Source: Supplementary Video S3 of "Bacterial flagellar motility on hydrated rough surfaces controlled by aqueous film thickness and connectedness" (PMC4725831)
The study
The authors use a porous ceramic disc connected to a liquid reservoir as a model of unsaturated soil. Lowering the reservoir applies suction (matric potential; 0 kPa is water-saturated, more negative is drier). They measure the water film on the surface and track single flagellated soil bacteria, Pseudomonas protegens CHA0, at different matric potentials.

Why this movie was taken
It is the recording at −2 kPa on the 'smooth' (polished) ceramic; a companion movie shows 0 kPa. Bacteria are stained with the fluorescent dye Syto9 (green in the frames) and placed on the disc; the system equilibrates about 5 min after each change of suction. Single panel, epifluorescence, 10x objective, looking at the ceramic surface. The legend gives 36 pictures over 10 s (about 0.3 s apart); the file repeats frames. A clock is printed bottom left, and a scale bar bottom right (appears to read 75 µm).

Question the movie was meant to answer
How do individual bacteria behave on the ceramic surface at this matric potential, and do any change position over 10 s, how far and along what paths?

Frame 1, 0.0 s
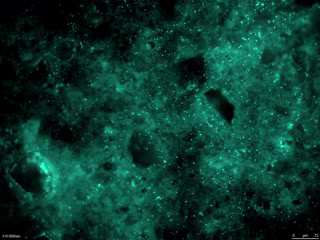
Single *Pseudomonas protegens* cells lie scattered over a polished but still pitted ceramic, held in whatever water the pores and roughness retain under −2 kPa of suction. Syto9 binds nucleic acids, so each bright point is probably one cell or a small cluster. The dye reports where cells are, not whether they are alive or have working flagella. The diffuse glow is probably unresolved cells plus dye held in the ceramic.

In bulk water, this bacterium swims by rotating polar flagella. Its relative *P. putida* averages about 32 µm/s in liquid [PMC9765564], so in 10 s a free swimmer could cover perhaps a quarter to a third of this roughly 900-µm-wide field. Suction draws water into pores and corners and thins the film elsewhere. Once the film approaches cell thickness, viscous drag near the wall and capillary force from the air–water surface, which pins the cell down, can overcome flagellar thrust. The experiment asks whether enough connected liquid remains for swimming.

Cells are dense on some parts of the surface and sparse on others, and dark pits tens of micrometres across interrupt it. These pits may be deep or drained; fluorescence alone does not map the water. One frame cannot separate swimmers from pinned cells, so the cells' positions here are the baseline.

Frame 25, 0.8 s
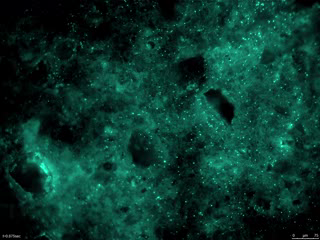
Nearly all *P. protegens* cells hold their places through 0.88 s on the movie's clock, but one is already travelling. It sits on the narrow ridge between the squarish pit and the angular pit, and creeps about 7 µm along the edge of the dense patch. That is roughly 8 µm/s, several times slower than bulk swimming but far faster than diffusion, which would carry a loose cell only about a micrometre in this time. Flagellar thrust working against strong drag is the likeliest engine; local flow is possible, although neighbouring cells do not move with it.

The points along pit rims, the cell clusters and most isolated cells keep the same arrangement. For them, the retained film is probably too thin, with wall drag and the capillary force of the air–water surface holding cells against the ceramic. Attached or non-motile cells would look the same. Faint swimmers could be lost in the glow.

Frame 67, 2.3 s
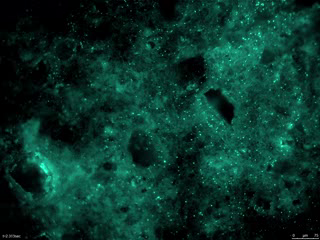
Two *P. protegens* cells move clearly by 2.31 s on the movie's clock while almost all the others stay held. The traveller between the two dark pits turns off the ridge and onto the dark margin of the squarish pit, covering about 10 µm since the last note at 6–7 µm/s. Away from the pits, a dim cell on sparse ground runs more than 20 µm in about 1.4 s, near 16 µm/s. Patches of retained water must therefore still let a cell swim some way, if these are swimmers.

The line of cells beside the angular pit, the cells around the bright patch further out and most isolated ones keep their spacing. Even a cell slowed to 5 µm/s would have shifted about 7 µm since the last note, so slow, steady swimming looks unlikely for these. Cells show no shared drift, so liquid is not visibly carrying the population along, which favours self-propulsion in the two movers.

Capillary pinning in a thin film fits the still majority, but adhesion or inactive flagella remain possible. The overall dimming is probably Syto9 bleaching, not cell loss.

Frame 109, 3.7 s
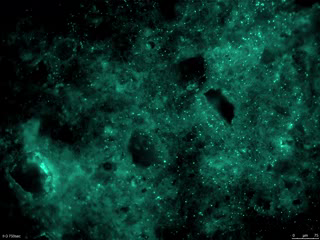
The travelling cell nearly stops at the dark margin of the squarish pit by 3.75 s on the movie's clock. For about a second it stays within a micrometre or so, then edges back some 3 µm toward the dense patch. It has probably reached the limit of the water it can enter, or is changing direction there; *Pseudomonas* swimmers often reverse. The dim cell on sparse ground has also turned, and has come back about 10 µm of its earlier run. Both movers thus look confined rather than free to continue.

The great majority still hold their places, including the row along the angular pit and the cells around the bright patch beyond it. A loose, non-swimming cell should have diffused roughly 2 µm since the start, near the limit of what can be seen, and less close to a wall. Their fixed pattern therefore leans weakly toward being physically held, by capillary pinning or by adhesion, rather than floating with idle flagella. The movie alone cannot separate those two.

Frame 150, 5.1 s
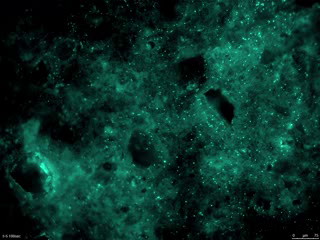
The travelling cell leaves the squarish pit's margin and heads toward the angular pit, covering about 8 µm by 5.2 s on the movie's clock. The dim cell on sparse ground returns to about where it began, completing an excursion of some 20 µm out and back. Inside the rounded pit, one faint cell near the rim has been wandering over about 8 µm, faster than diffusion should carry it, while its two neighbours stay put. The movers therefore patrol small territories rather than dispersing.

This fits water retained in patches. At −2 kPa, capillarity gives a meniscus radius of about 36 µm, so corners and some pits could still hold water, while flatter ceramic probably carries a film thinner than a cell. A swimmer could work within a wet pocket and be stopped or turned at its edge. The film is not visible, so this is inference.

Most cells, including the row beside the angular pit, remain fixed. Some may sit in wet pockets yet adhere there. Cells turning in place would be missed at 10x, so stillness means no displacement, not necessarily stopped motors.

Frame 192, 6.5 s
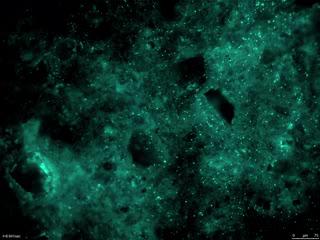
The travelling cell continues toward the angular pit, advancing about 8 µm at 5–6 µm/s through about 6.6 s on the movie's clock. It now closes on a fixed bright clump that lies on the ridge between the pits. Its persistent heading over more than two seconds is hard to explain by diffusion and supports slowed swimming. The dim cell on sparse ground has gone quiet, keeping within a few micrometres of its starting place, so movement can pause as well as turn.

The row beside the angular pit, the cells around the bright patch beyond it and most scattered cells keep their spacing. The bright rim of the large pit also stays in place, so I see no sign of cells or dye being drawn into it. A loose, non-swimming cell should have diffused about 3 µm by now in bulk liquid, although less near a wall. That strengthens the case for most cells being held, by capillary force in a thin film or by adhesion; this recording still cannot separate the two.

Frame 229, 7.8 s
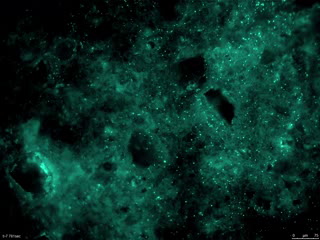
The travelling cell reaches the fixed clump on the ridge and slows there, adding about 6 µm by about 7.8 s on the movie's clock. It probably meets an obstacle or stays in the wedge of water around the clump. The faint wanderer near the rim of the rounded pit keeps moving within the same few micrometres. The row beside the angular pit, the dense patch above it and most cells around the bright spot beyond remain fixed. Continued dimming is consistent with Syto9 bleaching.

Force scales show why the outcome could be so divided. Flagellar thrust in swimming bacteria is generally around a piconewton or less. Surface tension acting around a micrometre-sized cell that protrudes through the film can reach nanonewtons or more, pressing it onto the ceramic, where friction resists sliding. A cell in a slightly deeper pocket escapes that force and meets mainly viscous drag, while a pinned neighbour probably could not free itself even with active motors. That remains inference, because firm adhesion would give the same stillness.

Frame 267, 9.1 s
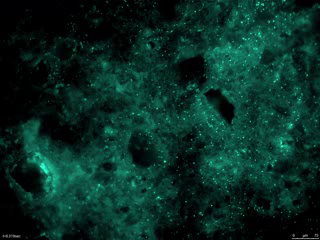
The travelling cell skirts the clump and moves on along the ridge toward the head of the row beside the angular pit, another 6 µm or so by about 9.2 s on the movie's clock. It follows the relief and passes around the fixed clump, as expected of a swimmer guided by wet corners and edges.

The cells lining the angular pit and most of those around the bright patch keep their spacing. A net shift of more than about 3 µm should be visible, so net speed of these held cells is below roughly 0.3 µm/s, around a hundredfold less than typical bulk swimming. The movers lie between: about 5 µm/s for the traveller, and short excursions for the few others.

Capillary pinning in a thin film is a good explanation for held cells but is not shown. The sharper test is rewetting these same cells: pinned cells with working flagella should swim again, whereas firmly adhered or inactive ones should stay put.

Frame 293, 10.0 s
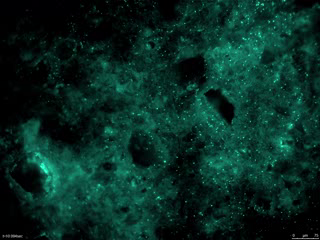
The travelling cell finishes at about 10 s on the movie's clock near the head of the row beside the angular pit, having moved another 7 µm. Altogether it went about 36 µm from its start along a bent path of roughly 55 µm, averaging 5 µm/s. Roughly 96% of the cells I can follow finish where they began, and perhaps a dozen others wander or shift over a few micrometres to about 20 µm. Motility at −2 kPa is therefore rare, slow and local, not absent.

The 0 kPa companion movie shows several times more movers, some ending almost 60 µm from their start, but most of its cells are still too. Drying thus probably restricts the swimmers, while part of the stillness here is likely adhesion or inactive flagella. Earlier porous-surface work likewise confines flagellar motility to a narrow range of wet conditions, although some soil communities still disperse at −3.1 kPa [PMC6414393].

For most cells spread would then depend on growth or rewetting. Ten seconds cannot exclude rarer or slower movement.

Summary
*Pseudomonas protegens* swims by rotating polar flagella, which need liquid deep enough to surround the cell. On porous ceramic, −2 kPa of suction draws water into pores and corners and probably leaves a film thinner than a cell over flatter ground. There the air–water surface can press a cell down with far more force than its flagella produce.

Syto9-stained cells lie scattered over the ceramic and around its pits, and about 96% of those I can follow stay in place for 10 s. A few move. One crosses the ridge between the squarish and angular pits: it enters the squarish pit's dark margin by 2.3 s, stalls there until about 3.7 s, then turns toward the angular pit, skirting a fixed clump after 7.8 s. A dim cell on sparse ground runs over 20 µm by 2.3 s and is back by 5.1 s. Another wanders near the rim of the rounded pit. There is no shared drift. Fluorescence dims by about a quarter, probably by bleaching.

The likeliest state is a population with motility confined to isolated wet pockets, swimmers slowed by drag and turned at the edges. Adhesion or inactive flagella may hold many of the others.

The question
Most cells do not change position: their net shift is under about 3 µm, or 0.3 µm/s. The clearest mover ends about 36 µm from its start after a bent path of roughly 55 µm, at about 5 µm/s. The dim cell goes some 20 µm out and back, and perhaps a dozen others shift or wander over shorter distances.

The 0 kPa companion supplies a comparison. About 20 of 570 cells there leave their starting places, against about 4 of 600 here, and some end almost 60 µm away. Because most cells are still at 0 kPa too, stillness at −2 kPa cannot all be put down to the film. The two fields differ, and the movie shows neither the film nor the motors. Faint cells and turning in place could be missed; rewetting one field would separate pinning from adhesion.

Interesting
1. Cells are unevenly spread, dense around the angular pit and beyond it, sparse on darker ground. Drainage may have gathered them where water last remained, or they may have been deposited that way. The pattern is fairly clear, although uneven focus could exaggerate it; the cause is a guess. Image one field through stepwise drying with a water-film tracer.

2. The large bright-rimmed pit is surrounded by strong glow but few distinct cells. Syto9 could be marking packed or buried cells, or DNA released from dead ones; dye held in the ceramic or defocus is equally plausible. Confidence is low. Use confocal sections, a cell-free stained disc, DNase and a dead-cell stain.

3. The clearest traveller and the wanderer both lie at pits or their margins, where corners could hold deeper water, but the dim cell roams open ground. Movement is clear; wet refuges as its cause are a moderate guess from few cells. Map film depth and tracks together, and compare wild type with a flagellum-less mutant at several suctions.

